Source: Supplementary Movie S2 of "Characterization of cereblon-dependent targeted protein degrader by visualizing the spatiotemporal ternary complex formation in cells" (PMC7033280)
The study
The authors test whether a fluorescent protein-interaction reporter (Fluoppi) can be used in cells to study degrader molecules, which are meant to link a target protein to an E3 ligase. Cells carry one protein fused to Azami-Green (AG) and another to an Ash tag. By design, AG fluorescence is evenly distributed without interaction and gathers into foci if the two proteins interact.

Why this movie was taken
It is the 0.1 µM ARV-825 condition of a live-imaging series that also has a DMSO control and a lower dose. ARV-825 has a BRD4-binding and a cereblon (CRBN)-binding part. Human 293A cells were transiently cotransfected with BRD4-Ash and CRBN-AG. Green is AG (on CRBN); blue is Hoechst 33342 (DNA). Single merged panel, 60x water-immersion objective, 45 s between frames for about 1 h; printed clock in minutes. The first image (0 min) was taken about 80 s after the compound was added. Scale bar 20 µm.

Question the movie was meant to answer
Does the distribution of AG fluorescence change after ARV-825 is added, and if so, when and where in the cells?

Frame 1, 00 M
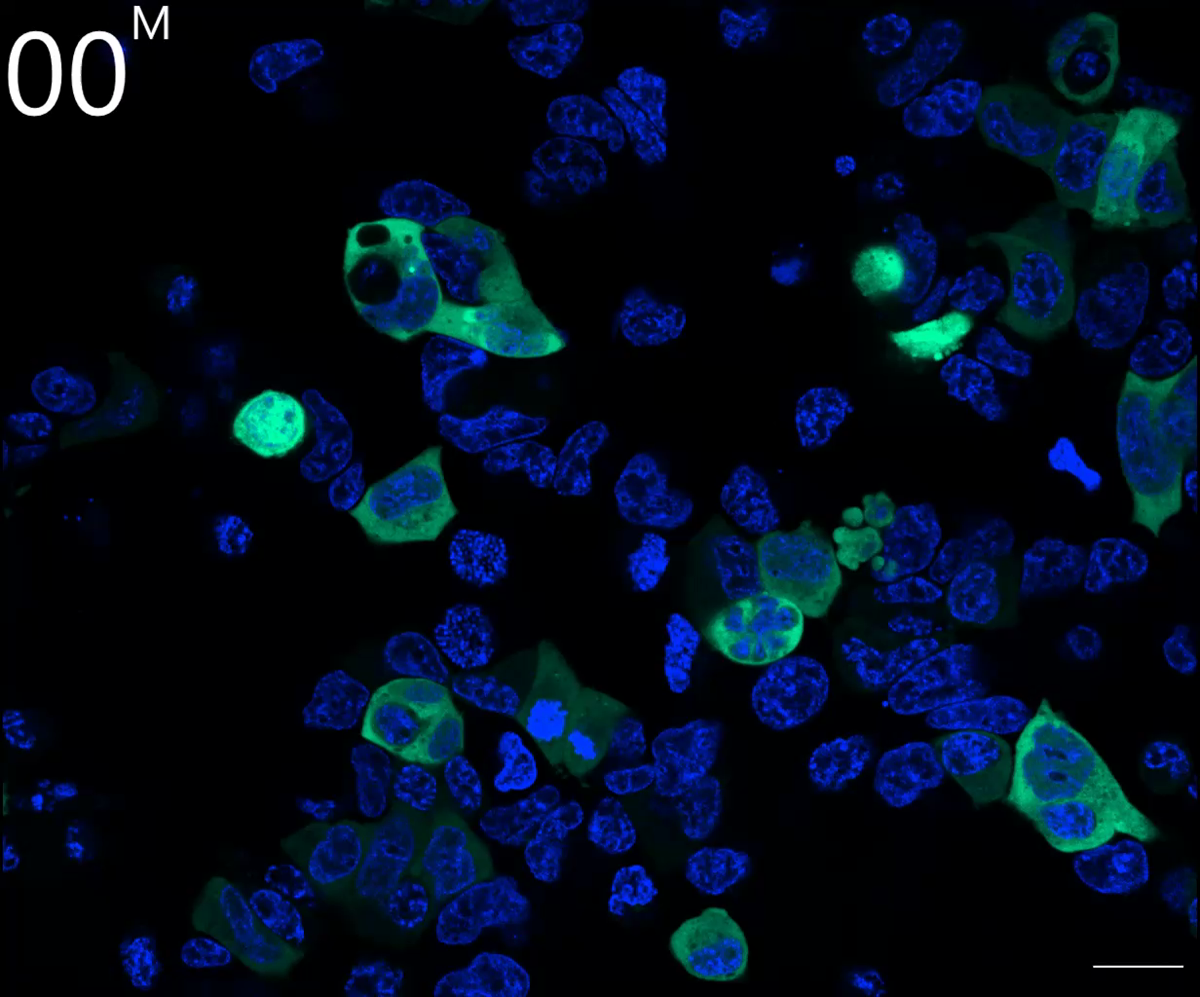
These 293A cells carry the two halves of an interaction reporter. CRBN, the substrate receptor of a CUL4 ubiquitin ligase, is fused to tetrameric AG, and BRD4, a bromodomain protein that binds acetylated chromatin, carries the self-assembling Ash tag. CRBN does not normally recruit BRD4. ARV-825 should bridge them, and because both tags are multivalent, many bridges would crosslink into foci. In cells, such bridging lets the ligase ubiquitinate BRD4 for proteasomal destruction, but the reporter reads association, not degradation. Since BRD4 is mainly nuclear, foci would be expected there, provided the drug and CRBN-AG both reach it.

About 80 s after addition, CRBN-AG is still largely dispersed. It fills the cytoplasm smoothly in most expressing cells and is usually weaker over the Hoechst-stained nuclei, with no clear nuclear foci. A few bright cytoplasmic spots, as in the vacuolated cell of the upper cluster, are probably aggregates from overexpression, though very early drug action cannot be excluded without a pre-drug image. Transient transfection leaves many cells without detectable CRBN-AG and makes the rest very unequal; BRD4-Ash is invisible, so its level is unknown. Some cells have condensed, mitotic-looking chromatin, and a few expressing cells are rounded or blebbing, probably stressed or dying already.

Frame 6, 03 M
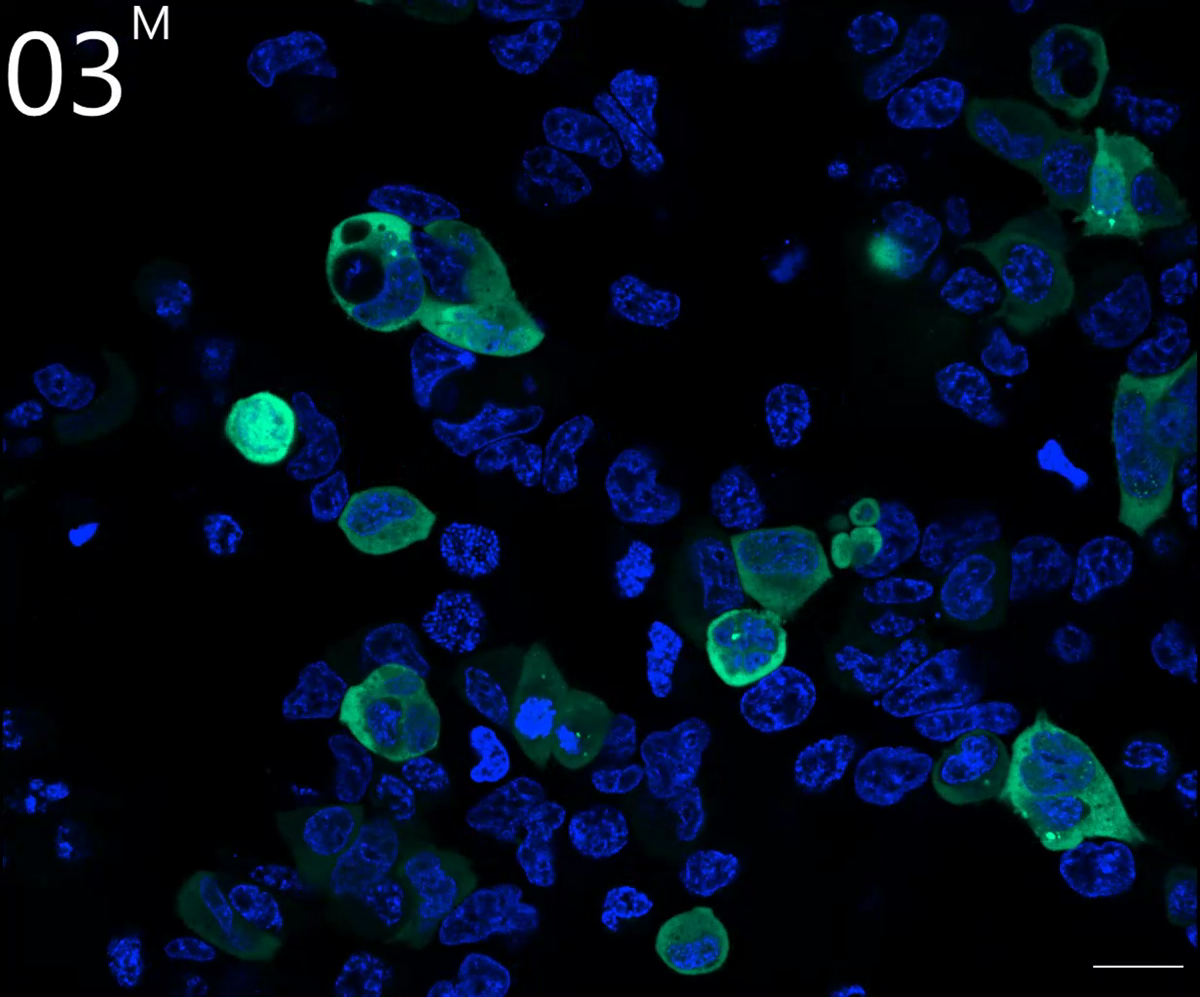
CRBN-AG begins to gather into foci within minutes of ARV-825 addition, as expected if the drug is bridging it to BRD4-Ash. Faint puncta in the dim pair with condensed chromatin brighten before the clock reaches 01, and foci persist there. By 03, foci also mark the edge of the lower-right polygonal group, the gap between lobes of the bright lobed nucleus beside the central polygonal cell, and cells at the right edge and upper right. This speed suits a permeable compound linking proteins already made; a related drug-triggered reporter also forms cytosolic puncta within a few minutes (PMC5390312).

These first foci are few and mostly cytoplasmic or against the nucleus. Only the right-edge cell has clear fine puncta across its nucleus, with a few specks just starting in the larger lower-right nucleus. Probably overexpressed BRD4-Ash is partly cytoplasmic, and in the condensed pair, if mitotic, nuclear envelope breakdown would mix the partners. Most CRBN-AG stays diffuse, and several expressing cells show no clear foci yet. The ragged bright cell leaves the plane, but persistent foci arising in separate cells argue against focal drift alone.

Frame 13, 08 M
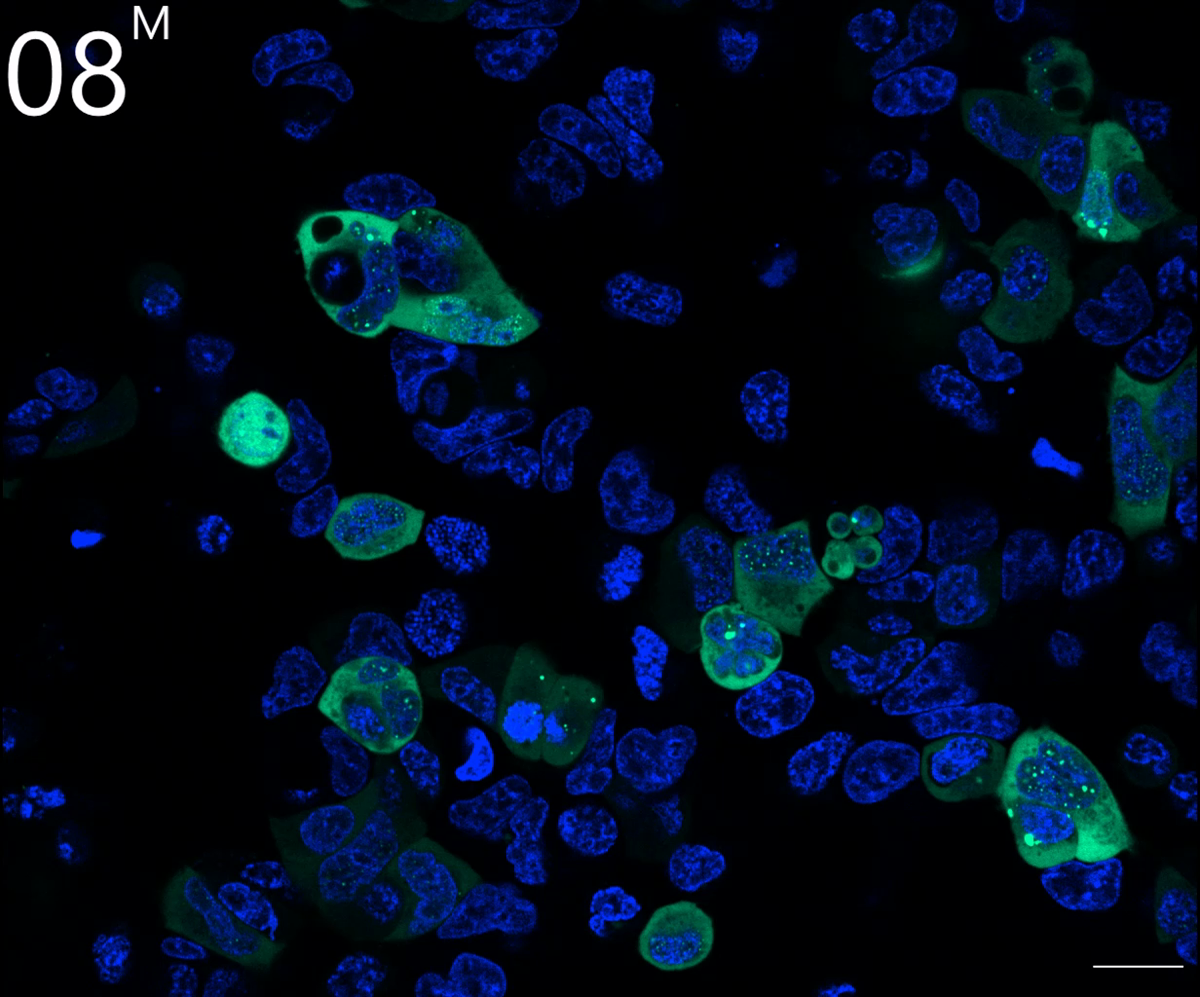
Drug-dependent assembly now spreads through the population and becomes mainly nuclear, where BRD4 normally resides: foci counted over Hoechst-stained nuclei rise more than tenfold between 03 and 08. In the central polygonal cell, CRBN-AG puncta appear over the nucleus by about 04, then multiply and brighten. The spindle-shaped cell to its left, the upper cluster and both CRBN-AG-containing nuclei of the vacuolated cell below the spindle-shaped one follow by 06–08. Several of these cells lacked clear foci at 03, so onset differs between cells by minutes. The very dim neighbour of the central cell also gains about ten foci by 08, so little CRBN-AG is needed.

CRBN-AG probably joins BRD4-Ash from its nuclear pool: in the larger lower-right nucleus, diffuse CRBN-AG falls by roughly a sixth as foci grow. Import may contribute. The foci are discrete, rather than coating chromatin, and in the condensed pair most lie away from it. That fits ARV-825 occupying BRD4's acetyl-lysine pocket, which should weaken chromatin binding, though this is inference. Cytoplasmic CRBN-AG remains abundant, and the very bright round cell on the left still lacks clear foci, perhaps because they are hard to resolve against its dense signal.

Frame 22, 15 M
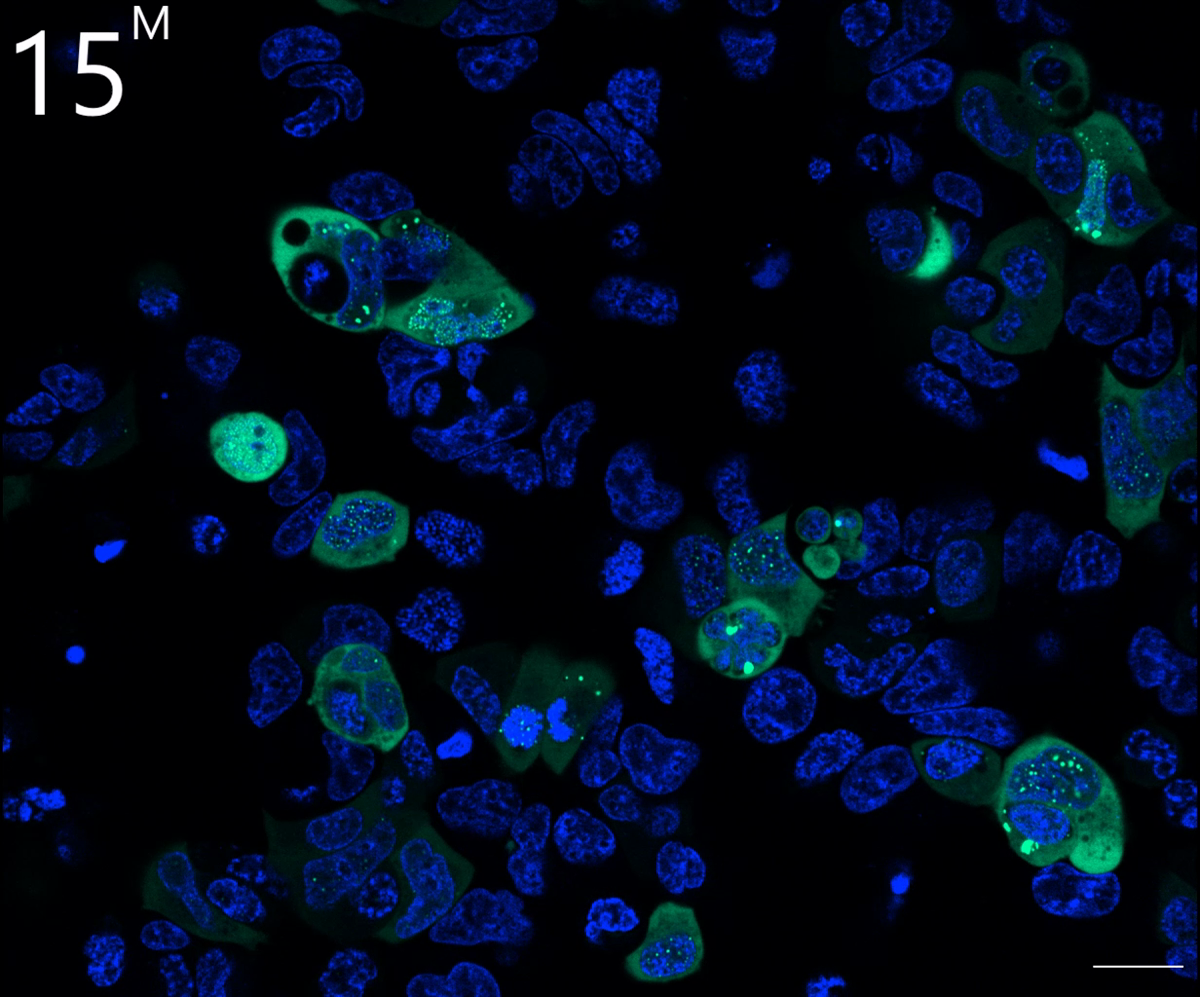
ARV-825-dependent assembly now does two things at once: new nuclear foci keep starting, and older ones grow. Nuclear foci rise by about two-thirds between 08 and 15. In the spindle-shaped cell CRBN-AG puncta increase from about 22 to 37 and brighten, the lower cell of the upper cluster fills with dense puncta, and the dim neighbour of the central cell gains more. In the larger lower-right nucleus the number holds near 23–28 while foci coarsen, as capture of diffuse partners would produce. The other nucleus of that group, apparently in a separate cell, stays only faintly granular, so adjacent nuclei respond at different times. The very bright round cell now looks finely granular, so it is probably responding too.

In the condensed pair, puncta gather over one chromatin mass from about 09–12. This weakens my earlier argument that foci lying away from chromatin reflect BRD4 release; some complexes may remain chromatin-associated, or simply lie nearby. Clefts deepen between the pair, perhaps late division or neighbours separating.

Cytoplasmic CRBN-AG stays largely diffuse, probably because partner BRD4-Ash is scarcer there. The rising foci cannot tell us whether BRD4 is being degraded.

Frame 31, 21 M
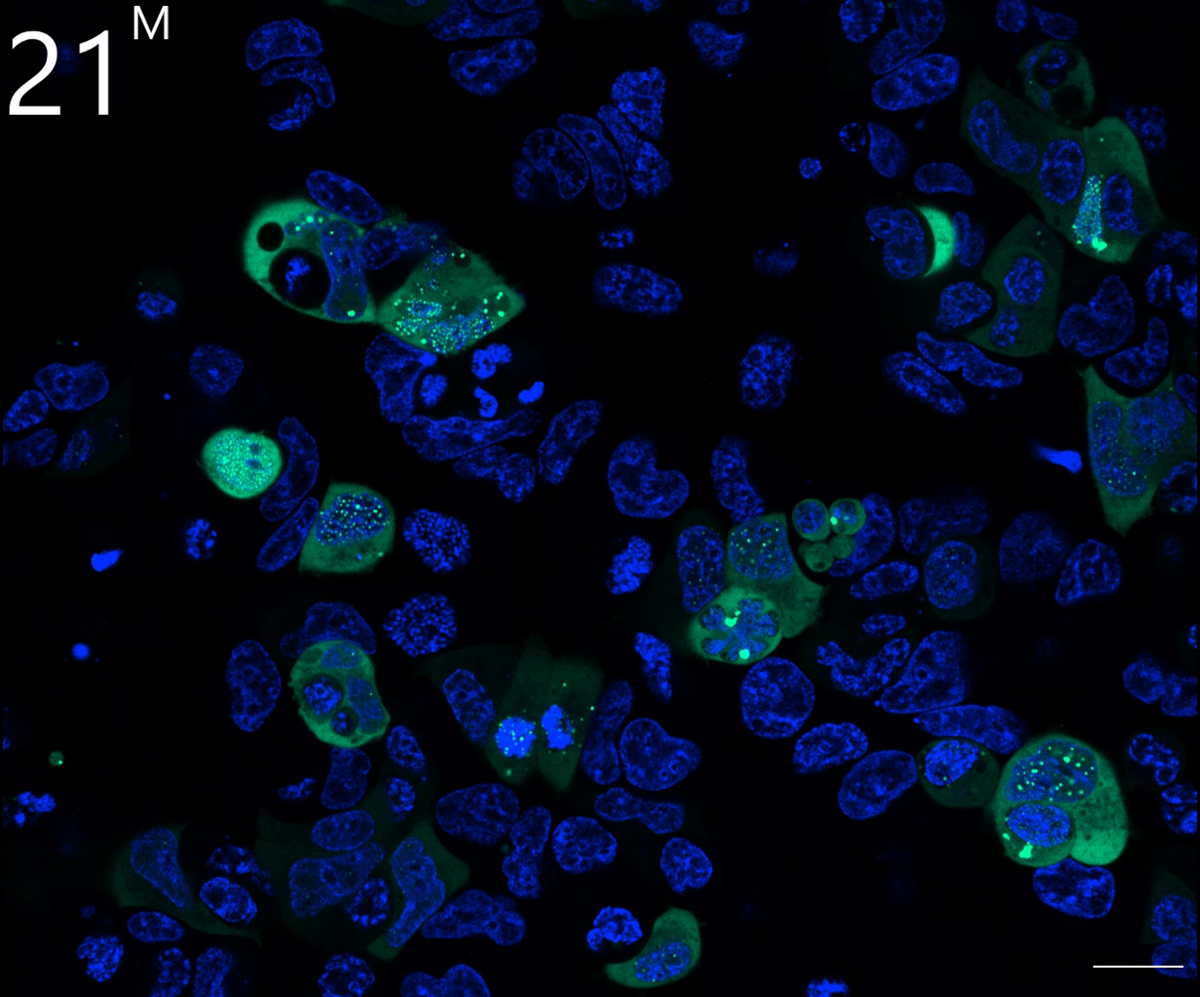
ARV-825-linked assemblies fuse and coarsen while the total number of nuclear foci levels off. In the vacuolated cell of the upper cluster, two bright nuclear foci approach at 15–16, touch at 17 and form one compact body by 18 that stays single to 21. Their combined CRBN-AG signal is conserved within about 15%, which supports fusion over loss of one focus. Related reporter droplets also fuse on touching and relax within minutes (PMC5390312), so these assemblies are probably liquid-like. Coarsening in the lower cell of the same cluster and in the cell below the bright round one fits fusion plus continued capture.

Timing stays uneven. The slower lower-right nucleus now fills with fine puncta, over ten minutes after its neighbour. The bright round cell's granules are clearer. In the opposite direction, the central polygonal cell's foci become fewer and fainter, and the vacuolated cell below the spindle-shaped one loses many of the nuclear foci it formed by 08; turnover or foci leaving the plane could explain both.

The condensed pair does not visibly advance through division. Near the upper cluster, a cell without clear CRBN-AG shows compact, separated chromatin fragments, suggesting apoptosis, which cannot be tied to the reporter here.

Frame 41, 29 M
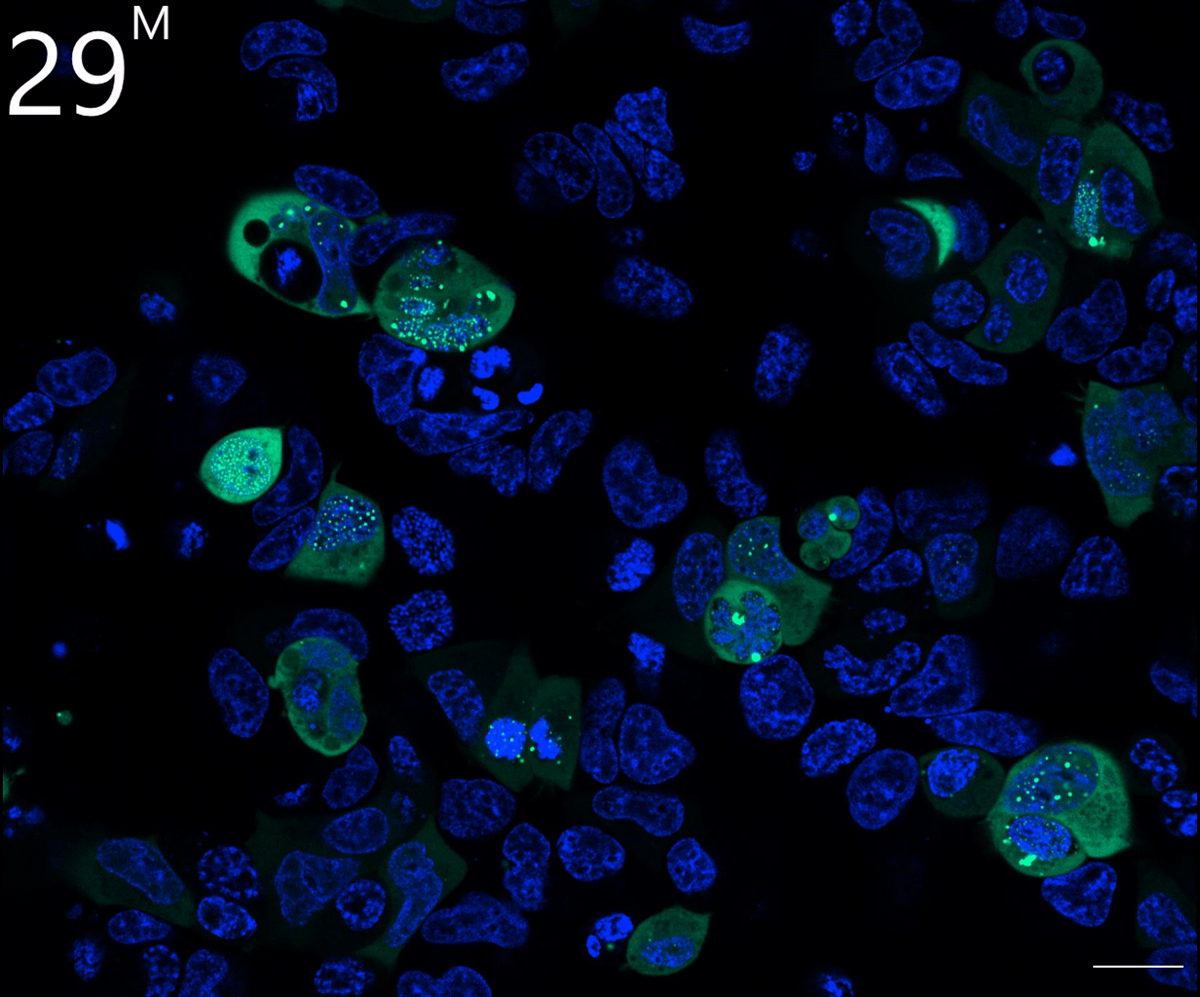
ARV-825-linked assembly now diverges between cells: foci keep growing in some nuclei and disappear from the plane in others, so a steady population total hides opposite changes. The dim neighbour of the central polygonal cell falls from about 17 foci to 5, and the central cell's total focal signal roughly halves even though a few foci look large. Their Hoechst texture stays equally sharp, so blur alone does not explain this. Foci leaving the plane, fusion, or loss of BRD4-Ash through degradation could; the reporter cannot separate these.

Meanwhile the late-starting lower-right nucleus grows from about 18 to 26 puncta. Foci also stand out around the condensed chromatin pair, which still does not visibly divide. Diffuse cytoplasmic CRBN-AG remains plentiful, consistent with BRD4-Ash, drug or nuclear access limiting assembly. The vacuolated cell below the spindle-shaped one now keeps few of its earlier nuclear foci, so its partner is present but the assemblies have dwindled in this plane.

Cell shape changes separately from assembly. The lower cell of the upper cluster retracts its pointed end and rounds by 29, the bright round cell becomes teardrop-shaped and keeps its granules, and the vacuolated cell develops a small bleb. Cortical tension or stress could cause these changes, but they cannot be attributed to ARV-825 here.

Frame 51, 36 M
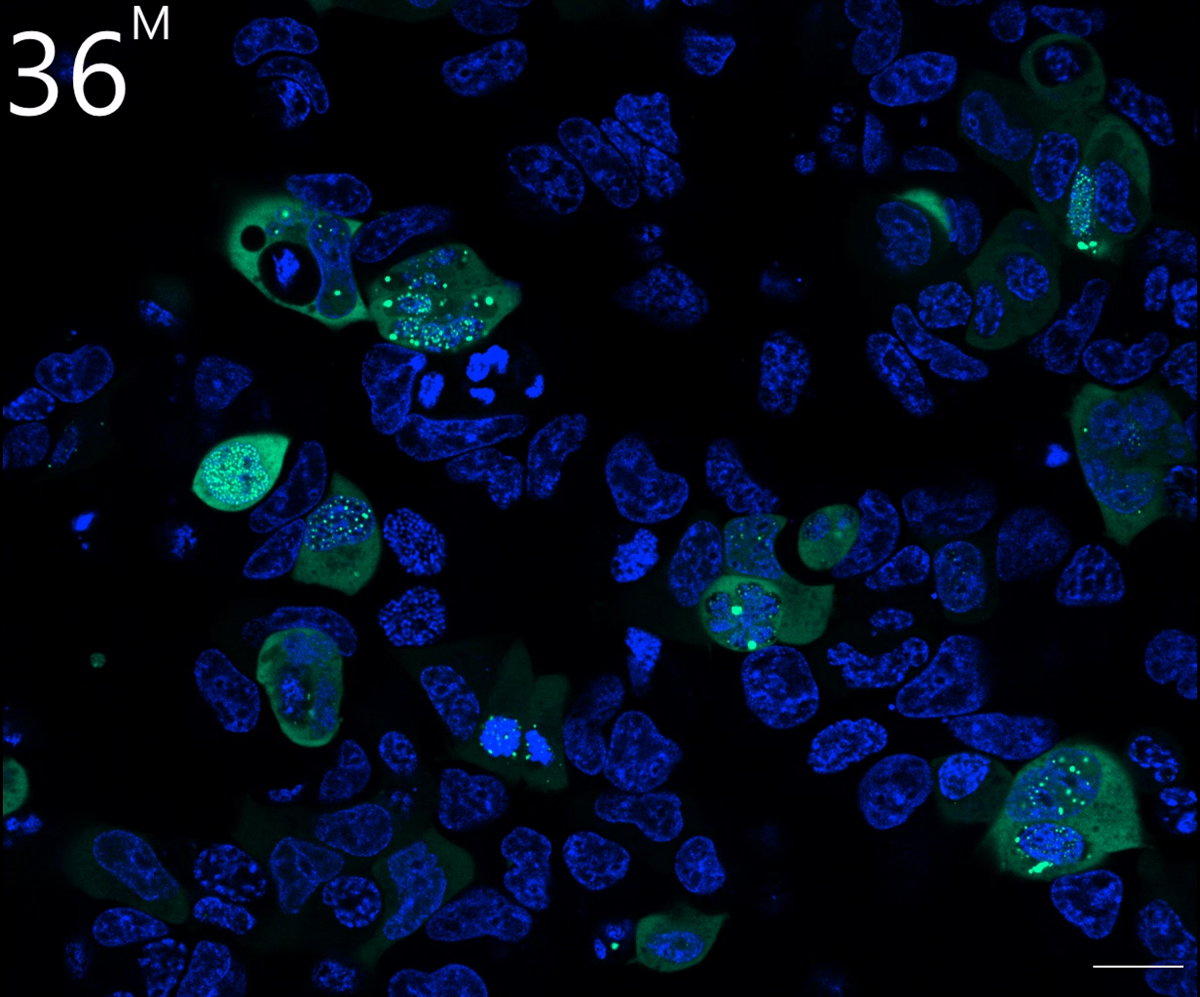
ARV-825-linked assembly keeps maturing, strongly in some nuclei and hardly in others. In the bright cell, now lemon-shaped, CRBN-AG granules become coarser and sharper but stay within the nucleus and spare a few patches, probably nucleoli, while the plentiful cytoplasmic CRBN-AG stays smooth. This fits nuclear BRD4-Ash setting where foci form. Puncta brighten in the late-starting lower-right nucleus, and new small ones appear in the lobes of the lobed nucleus, whose central assembly closes from an open, C-shaped body into a compact one, as a liquid-like cluster relaxing after fusion would. The central cell's few foci stay faint, and its dim neighbour has almost none left.

In the vacuolated cell below the spindle-shaped one, bright foci show from about 32 in the clear space between its haloed nucleus and its neighbour. The larger is sharp only during a brief focal shift, so these foci had probably formed out of plane.

Cell shape stays dynamic and partly reversible. The rounded cell of the upper cluster regains angular edges, and the vacuolated cell blebs at 33 and again at 35, each bleb shrinking within about a minute, as cycles of cortical contraction and repair would produce. Beside the central cell, a lobed, blebbing cell becomes one smooth, rounded body, perhaps by bleb retraction or swelling during death; neither outcome implicates the drug.

